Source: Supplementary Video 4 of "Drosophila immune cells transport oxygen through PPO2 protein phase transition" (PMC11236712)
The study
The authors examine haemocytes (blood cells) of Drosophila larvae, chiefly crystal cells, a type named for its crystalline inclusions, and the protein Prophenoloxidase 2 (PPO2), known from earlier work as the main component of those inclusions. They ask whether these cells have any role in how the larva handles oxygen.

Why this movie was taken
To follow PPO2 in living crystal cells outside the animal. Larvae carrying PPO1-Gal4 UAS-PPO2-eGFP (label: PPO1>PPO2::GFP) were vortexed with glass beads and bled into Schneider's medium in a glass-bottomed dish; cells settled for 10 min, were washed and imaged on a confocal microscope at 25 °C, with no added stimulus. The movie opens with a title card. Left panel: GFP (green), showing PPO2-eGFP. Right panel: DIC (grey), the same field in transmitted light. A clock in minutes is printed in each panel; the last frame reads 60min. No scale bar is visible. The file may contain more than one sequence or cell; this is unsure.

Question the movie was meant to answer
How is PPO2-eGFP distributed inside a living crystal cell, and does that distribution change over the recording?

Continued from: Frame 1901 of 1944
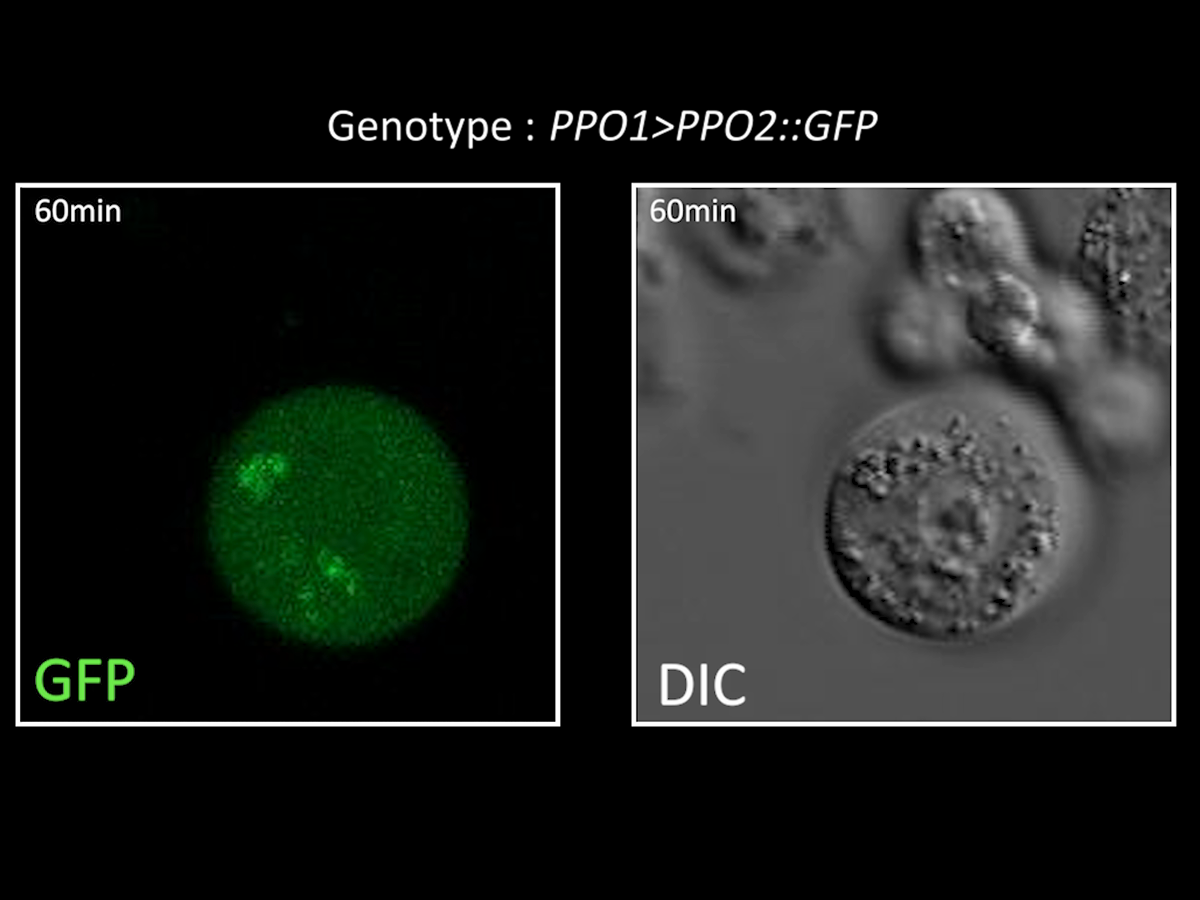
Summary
Crystal cells hold PPO2 in two exchangeable states: dispersed through the cell, or packed into dense inclusions. The movie shows one cell for each direction, probably two different cells, each repeated as GFP, DIC and paired views. In the assembling cell, PPO2-eGFP is almost even at 0 min. Three inclusions appear between 15 and 25 min and grow nearly in place to 50 min, while smaller ones form around them. This pattern suggests nucleation followed by addition of PPO2, but the dispersed signal falls only slightly, so recruitment from it is plausible rather than shown. In the disassembling cell, most PPO2-eGFP starts in blocky masses, some matching straight refractile bars. Their edges blur from 10–20 min, most are gone by 40 min, and the last DIC ridges give way to granular cytoplasm by 60 min, leaving two small clusters. Both cells keep a closed outline with no visible PPO2 escape, so neither change needs rupture. The trigger is unknown, and oxygen was not tested.

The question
PPO2-eGFP is partly dispersed and partly concentrated in inclusions, and the balance shifts within an hour in either direction. The movie answers this clearly for these two cells: assembly in frames 301–481 and 865–1017, disassembly in frames 1209–1437 and 1721–1901. It answers only partly whether this is a crystal transition. Straight bars shared by GFP and DIC support crystals in the disassembling cell. The assembling inclusions are rounded; two of the three large ones match smooth DIC domains, but without natural facets, and no lattice is resolved. No single cell completes a cycle. A passing focus change dims the assembling cell at 15 min. The disassembling section loses about 40% of its signal, so bleaching, dilution or spread out of the plane affect intensities, though bleaching alone cannot explain why inclusions dim more than their surroundings. The tag, overexpression or bleeding could influence the behaviour.

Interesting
Cells of one genotype, with no added stimulus, move in opposite directions. Their starting PPO2 concentration, pH or oxygen may lie on different sides of a solubility threshold. The opposite directions are clear, but the explanation is a guess. Many cells could be imaged with a pH sensor under controlled oxygen.

A small PPO2-eGFP fraction resists dissolution to 60 min; one cluster overlies refractile granules and the other an irregular refractile lump. It could be trapped among organelles, misfolded, or leftover crystal able to seed reassembly. I am confident it persists, but not what it is. Organelle markers, photobleaching recovery and a second assembly cycle in the same cell would help.

The disassembling cell loses a flattened flank, bulges, becomes round and widens in two stages: by about 10% in average diameter over the first 20 min, and by about 7–8% from 40 min. Swelling could dilute PPO2 and favour dissolution, or stiff crystals could have constrained the cell. Rounding is clear, but a volume increase is only moderately likely. Three-dimensional volume imaging during osmotic shifts, with PPO2-null cells as controls, would separate these.

